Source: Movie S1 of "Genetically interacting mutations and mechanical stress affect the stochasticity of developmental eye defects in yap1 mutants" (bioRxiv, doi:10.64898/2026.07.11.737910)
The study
The authors use live confocal imaging of zebrafish embryos, together with genetic, drug and temperature manipulations, to ask why yap1 nl13 homozygous mutants variably develop coloboma, a failure to close the choroid fissure on the ventral side of the eye.

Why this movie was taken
It belongs to the analysis of early development of the retinal pigment epithelium (RPE), the outer layer of the optic cup, in control and yap1 nl13 mutant embryos. Movies S1 and S2 are cited together; this one is probably the control, but the file does not state the genotype. Single panel, lateral view of the developing eye. Green: E1-bhlhe40:GFP, marking RPE cells. Grey: Tg(β-actin:HRAS-RFP), outlining cell membranes. The printed clock runs from 0 to 11 h 45 min over 48 frames, so about 15 min apart. Scale bar 10 µm. The paper's related figure stills start at the 12-somite stage; whether the movie's time zero is the same is not stated.

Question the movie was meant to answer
When and where do GFP-marked RPE cells appear, and what happens to their shape, arrangement and position as the eye forms?

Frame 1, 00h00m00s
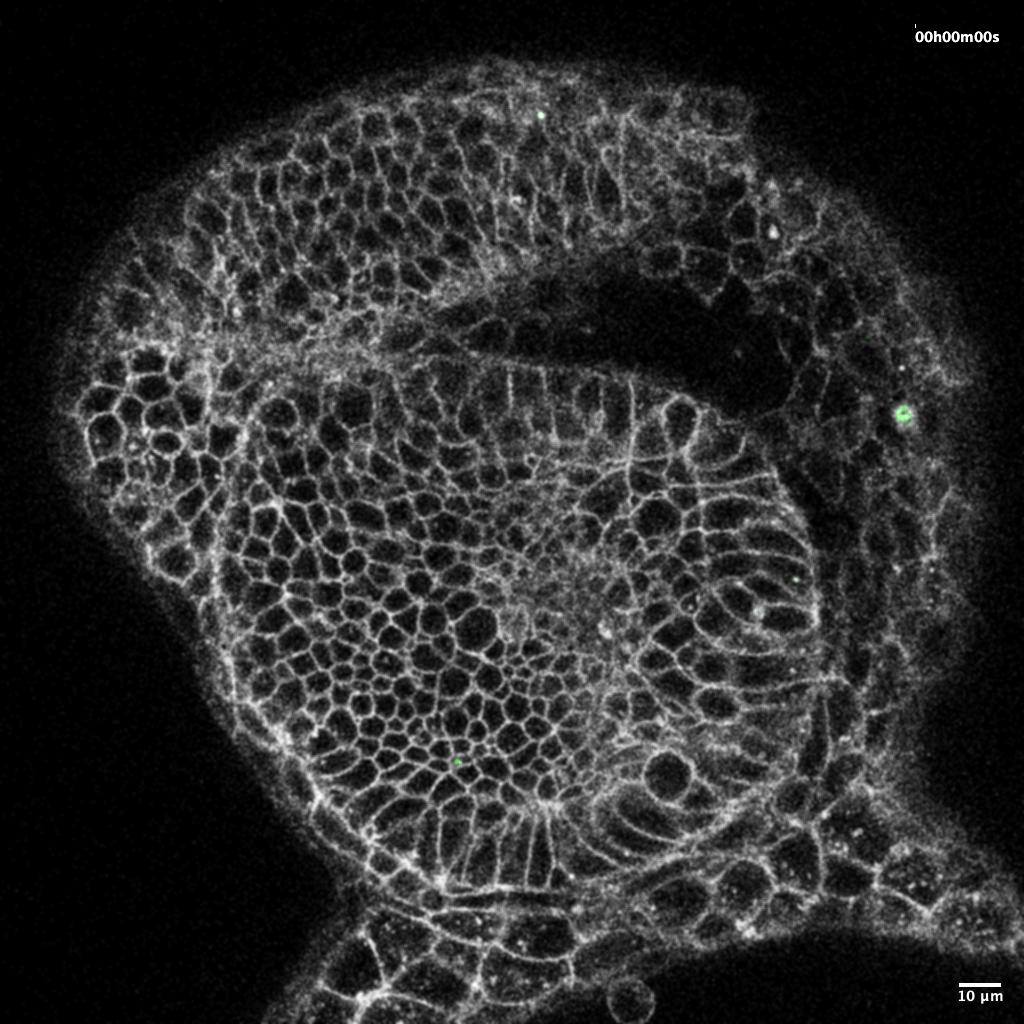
The optic vesicle, an outpocketing of the forebrain, is still a largely unpatterned-looking epithelium with no clear RPE population. The membrane marker outlines it as a rounded mass between the brain above and the yolk below: cells are elongated and radially arranged along its periphery, while the interior shows small polygonal profiles, probably the same kind of tall cells cut crosswise. A few large, round cells are probably in mitosis, as expected of a proliferating neuroepithelium. No lens or choroid fissure is recognisable in this plane.

From other zebrafish work, RPE progenitors arise in the dorsomedial part of the vesicle, switch on bhlhe40, then flatten and spread around the back of the cup. Meanwhile, future neural retina cells move around the rim into the inner layer. Yap, a transcriptional co-activator, works with TEAD factors to promote RPE identity, so its loss could leave too few RPE cells or impair their spreading, and perhaps fissure closure.

E1-bhlhe40:GFP gives only isolated specks, including a bright one outside the vesicle; none fills a cell within a coherent domain, so they are more likely debris or autofluorescence than RPE. The movie can now test where the reporter first appears and whether its domain grows by recruitment, division or cell flattening. The genotype is unstated, though probably control.

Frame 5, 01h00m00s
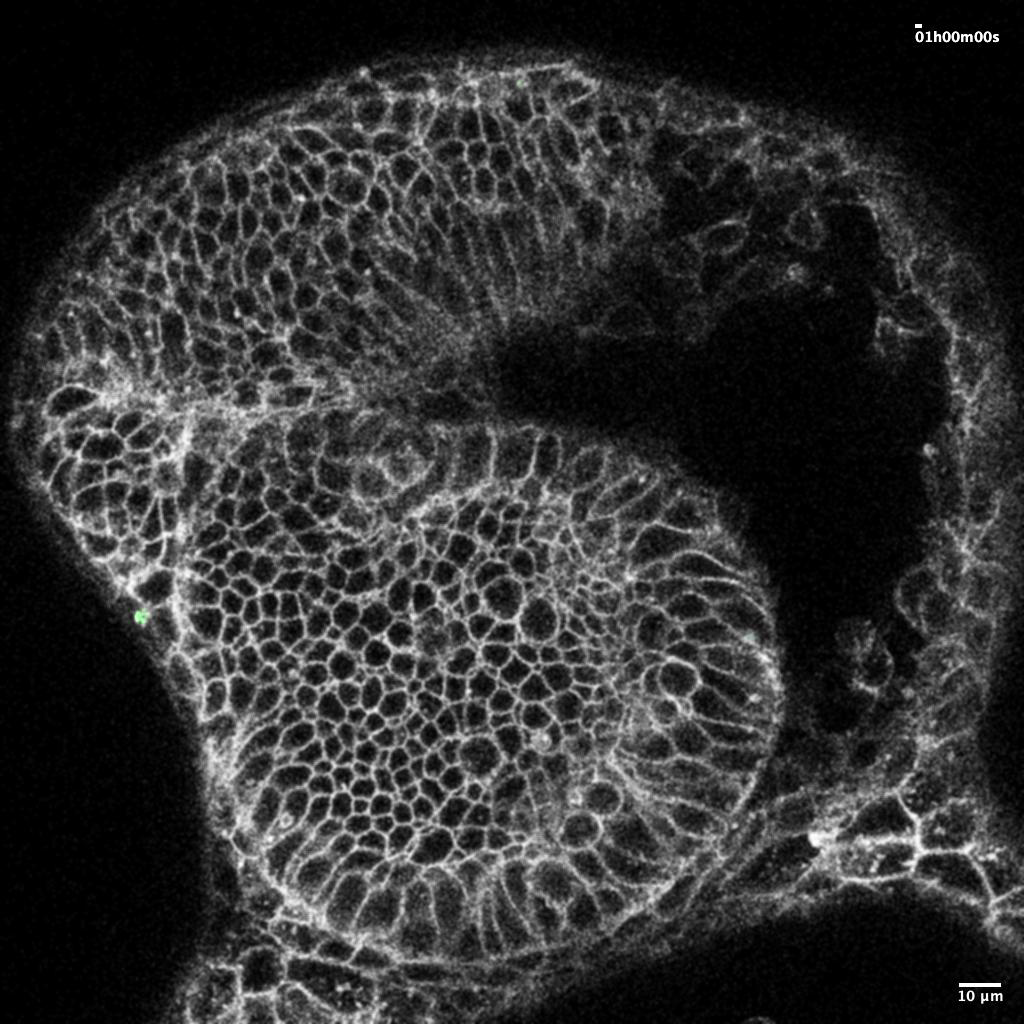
The optic vesicle is still growing and reshaping as an epithelium, with no detectable RPE reporter domain after an hour. Its outer cells keep their radial palisade, and the vesicle's outline has become somewhat rounder. Large round cells appear and disappear between time points, which strengthens the earlier reading that they are in mitosis. Several sit near the inner ends of the palisade cells, where a pseudostratified epithelium would divide if that side is apical. Two adjacent round cells could be new daughters, but no division was followed through.

Behind and above the vesicle, the narrow gap beneath the brain has become a wide space with only a few loose, probably mesenchymal cells. Matrix-filled space may be expanding as these cells rearrange, although a shift in optical plane could contribute.

E1-bhlhe40:GFP remains confined to specks. The brightest stays at the embryo's outer surface for most of the hour, supporting debris or autofluorescence. RPE progenitors may be present but not yet expressing the reporter, or may lie outside this plane.

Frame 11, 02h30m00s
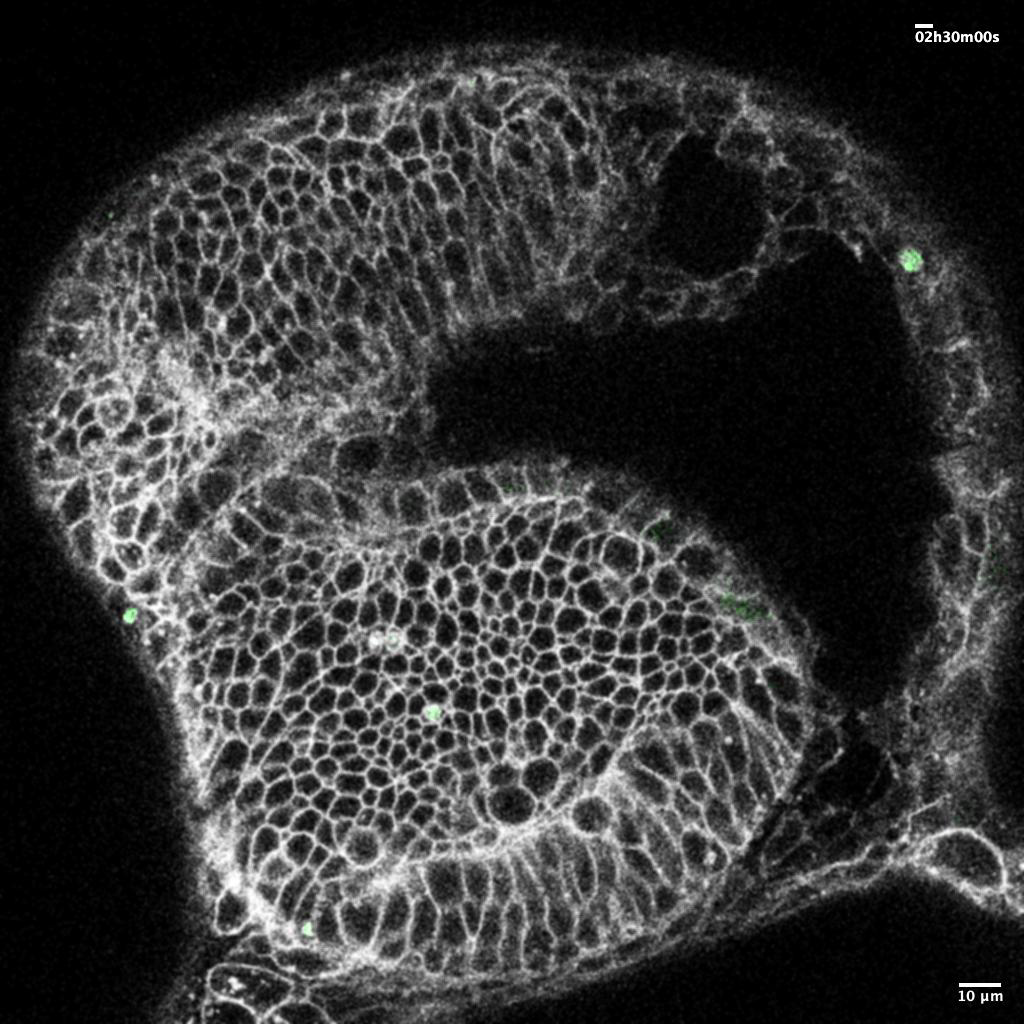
The optic vesicle is resolving into distinct epithelial layers, and the first plausible RPE cells are switching on E1-bhlhe40:GFP. Weak, diffuse reporter is just detectable in one narrow cell spanning the upper rear rim at about 2h, is clear there by 2h15m, and is joined at 2h30m by fainter patches further forward along the same rim. This location fits the dorsal RPE origin known from other zebrafish work (PMC8530511). So few cells argue for local onset of expression, though cells entering the optical plane could also contribute.

Rim cells on the brain-facing side are now short, whereas those on the yolk-facing side form a tall palisade. A sharp membrane-rich line separates that palisade from the crosswise-cut cells. Large round cells gather along it, supporting an apical interface where mitosis occurs. The difference in height probably reflects diverging regional fates, but no RPE flattening is yet clear.

The bright bodies in the skin remain outside the eye, while compact fragments inside the vesicle are probably dying cells or debris.

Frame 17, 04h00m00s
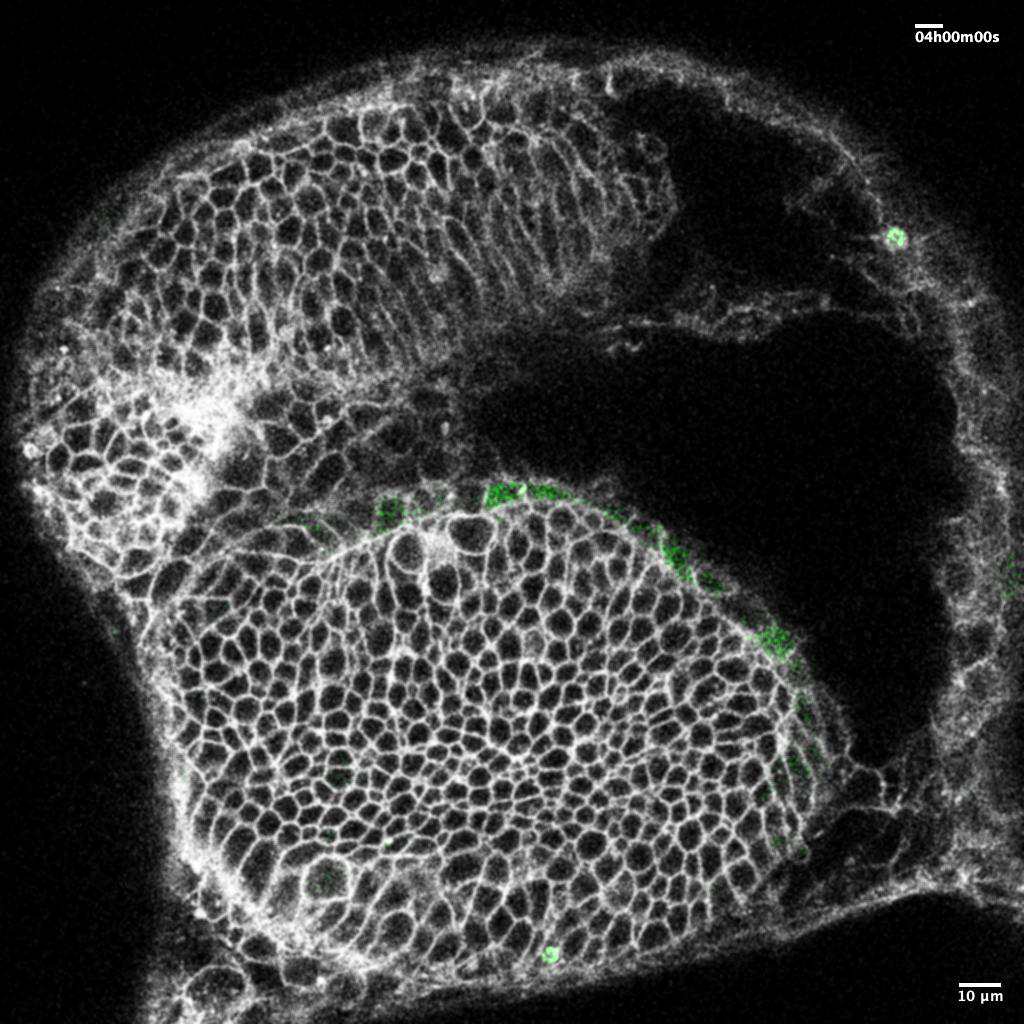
The RPE is emerging as a distinct, flattening layer over the brain-facing side of the eye. The E1-bhlhe40:GFP patch on the rear rim brightens while shifting about 12 µm along the rim toward the yolk, mostly by 3h; the next patch forward shifts less. Fainter patches brighten separately along the dorsal rim and, from about 3h15m, further forward, while faint reporter also reaches narrow cells lower on the rear rim. This supports progressive onset of expression in many cells more than expansion of one clone; no labelled cell was seen dividing.

The short rim cells become markedly thinner, and some GFP-positive ones are now stretched along the retinal surface. Flattening would let few cells cover a large area. Large round cells, probably mitotic, lie just beneath this layer, as expected if the retina's apical side faces the RPE.

The yolk-facing palisade gradually gives way to crosswise-cut cells as its inner boundary shifts toward the yolk. The labelled patch shifting the same way favours tissue turning around the rim, although focal drift could contribute. No choroid fissure is recognisable yet.

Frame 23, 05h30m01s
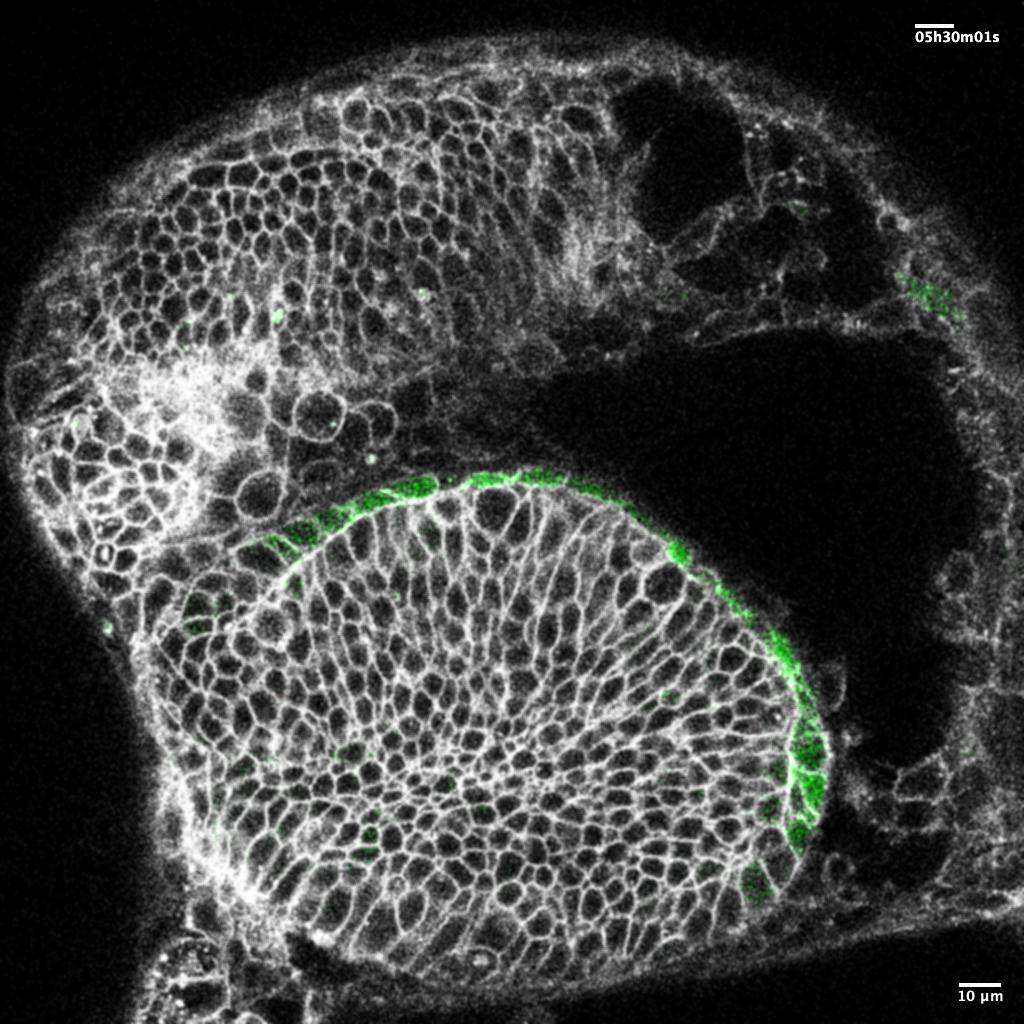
The RPE is joining up into a nearly continuous sheet over the brain-facing side of the retina. E1-bhlhe40:GFP brightens steadily and fills most gaps between the earlier patches. Its front end gains a few cells, while the rear rim, faint at 4h, becomes strongly labelled from about 5h with little further advance. Maturing expression and stretching therefore explain this growth better than bulk migration; no labelled division is evident.

RPE cells over the crown are now very thin, whereas those at both ends remain thicker, as if flattening spreads from the crown toward the rims. Faint reporter in a cell or two beyond the rear edge probably marks late recruits, although these could also be rim cells that will not stay RPE.

Beneath the sheet, retinal cells become longer and line up at right angles to it, consistent with a pseudostratified neural retina, though a changed optical plane could contribute. Large round, probably mitotic cells still sit against the RPE, supporting an apical surface there. No choroid fissure is recognisable.

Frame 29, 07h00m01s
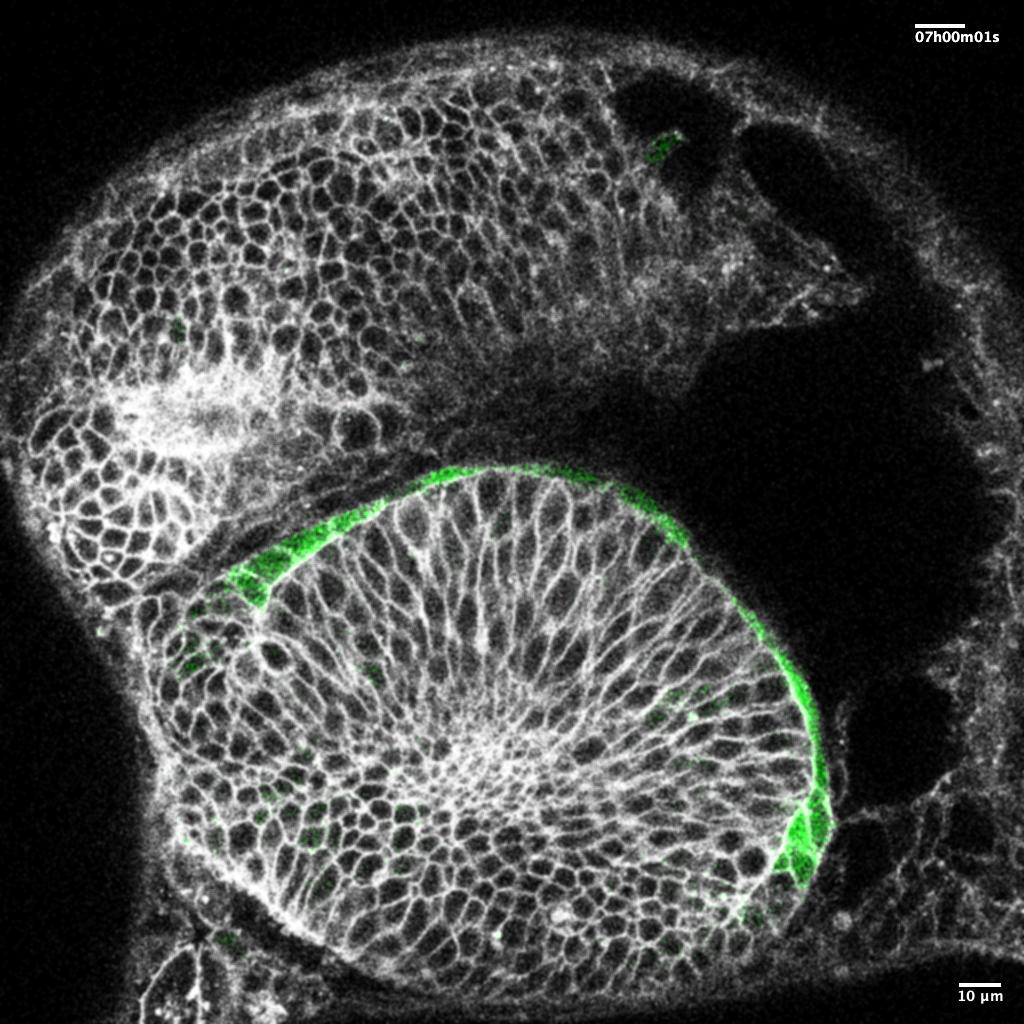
The RPE is turning from a row of cells into a thin squamous sheet, and its two rims are creeping around the growing neural retina. Its cells now form long, shallow profiles with few gaps in E1-bhlhe40:GFP. The edge cells stay thick and wedge-shaped, which supports flattening from the crown outward. Each edge advances only about a cell width, so stretching probably contributes more than recruitment. One labelled rear cell becomes a sharply outlined sphere about 10 µm across at 6h and is no longer round 15 min later, probably a mitosis, although daughters are not resolved. Weak reporter in a few cells on the retinal side of the rear wedge fades, as described for some early retinal progenitors (PMC8530511). One or two weak cells remain just beyond each wedge.

The neural retina changes more. From about 6h its cells lengthen into a fan, with outer ends against the RPE and narrow inner ends converging on a membrane-dense centre. If the outer side is apical, this centre gathers basal ends. In other zebrafish work, basal constriction helps fold the cup, and that may be happening here, though a shifted plane could exaggerate the fan. No choroid fissure is recognisable yet.

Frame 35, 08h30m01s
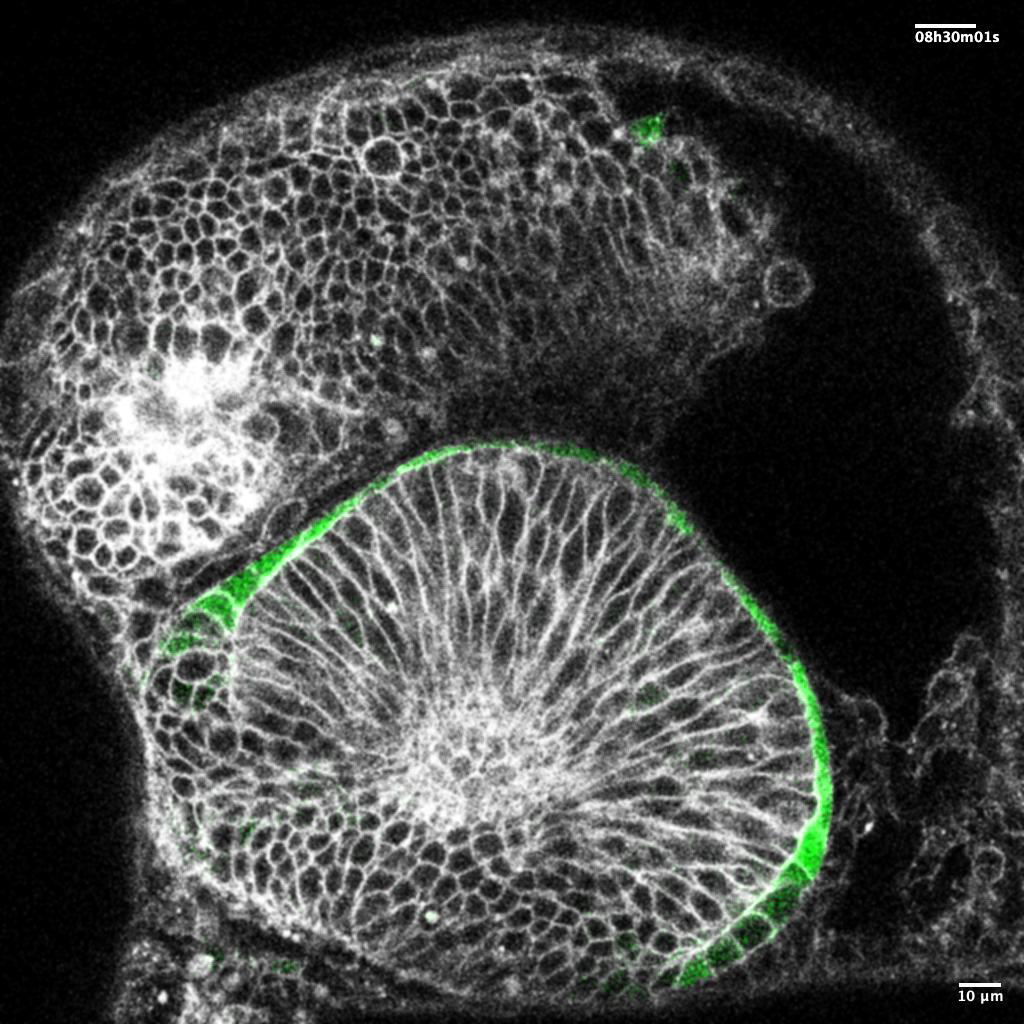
The RPE is now wrapping around the rear rim of the neural retina, much faster than before. From about 7h15m, a file of weakly E1-bhlhe40:GFP-positive cells extends beyond the bright rear wedge. By 8h30m it reaches the yolk-facing side, roughly 35 µm further on. Behind it, the wedge cells flatten into the sheet, while the newer cells remain thick and boxy, so flattening still follows reporter onset. At 8h15m the cell at the tip is brighter than those just behind it, so rim cells probably switch on separately, not in a wave passed from the wedge. Stretching may also carry the edge along, and some cells may enter the plane.

The front edge advances less: its wedge shifts slightly and stretches while one or two neighbours gain faint reporter.

Neural retinal cells nearer the rear rim join the fan, consistent with continued cup folding. Large round cells recur beneath the RPE. One that is round at 7h45m is elongated and pinched along the RPE at 8h, as expected of a cell dividing at the retina's apical surface. No choroid fissure is recognisable.

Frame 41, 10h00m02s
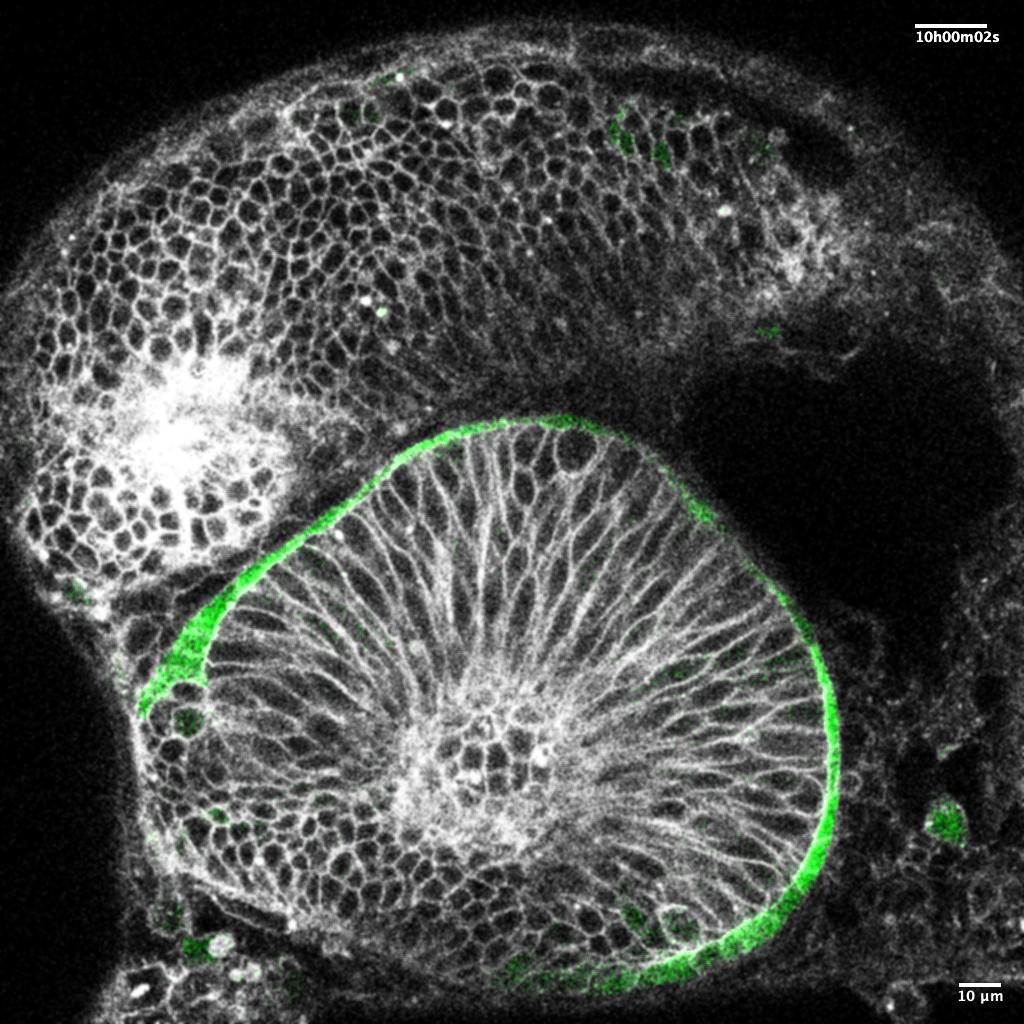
The RPE is closing around the rear of the cup as late recruits mature into flat sheet. The dim, boxy cells that filed around the rear rim brighten strongly for E1-bhlhe40:GFP and thin into one smooth band, while a new faint edge reaches a few tens of micrometres further along the yolk-facing side. The same order, reporter onset and then flattening, thus repeats at each advance. One labelled rear cell swells round at 9h15m; at 9h30m two bright compartments split by a new membrane fill its place. It has probably divided, though the partition is fainter 15 min later.

Weak reporter also appears in a few retinal cells just inside the rear rim. In other zebrafish work the reporter starts late in the ciliary margin, mainly at the rear (PMC8530511), so these are probably marginal progenitors.

The front edge now moves more clearly: its faint neighbours brighten and the wedge lengthens into a tapered tip around the rim.

In the fan's centre, a cluster of polygonal cells becomes distinct, ringed by the narrow retinal ends. This is probably lens tissue entering the plane as the cup deepens. Crosswise-cut cells still interrupt the fan on the yolk-facing front side, where the RPE remains open. The choroid fissure might form there, but no groove is visible.

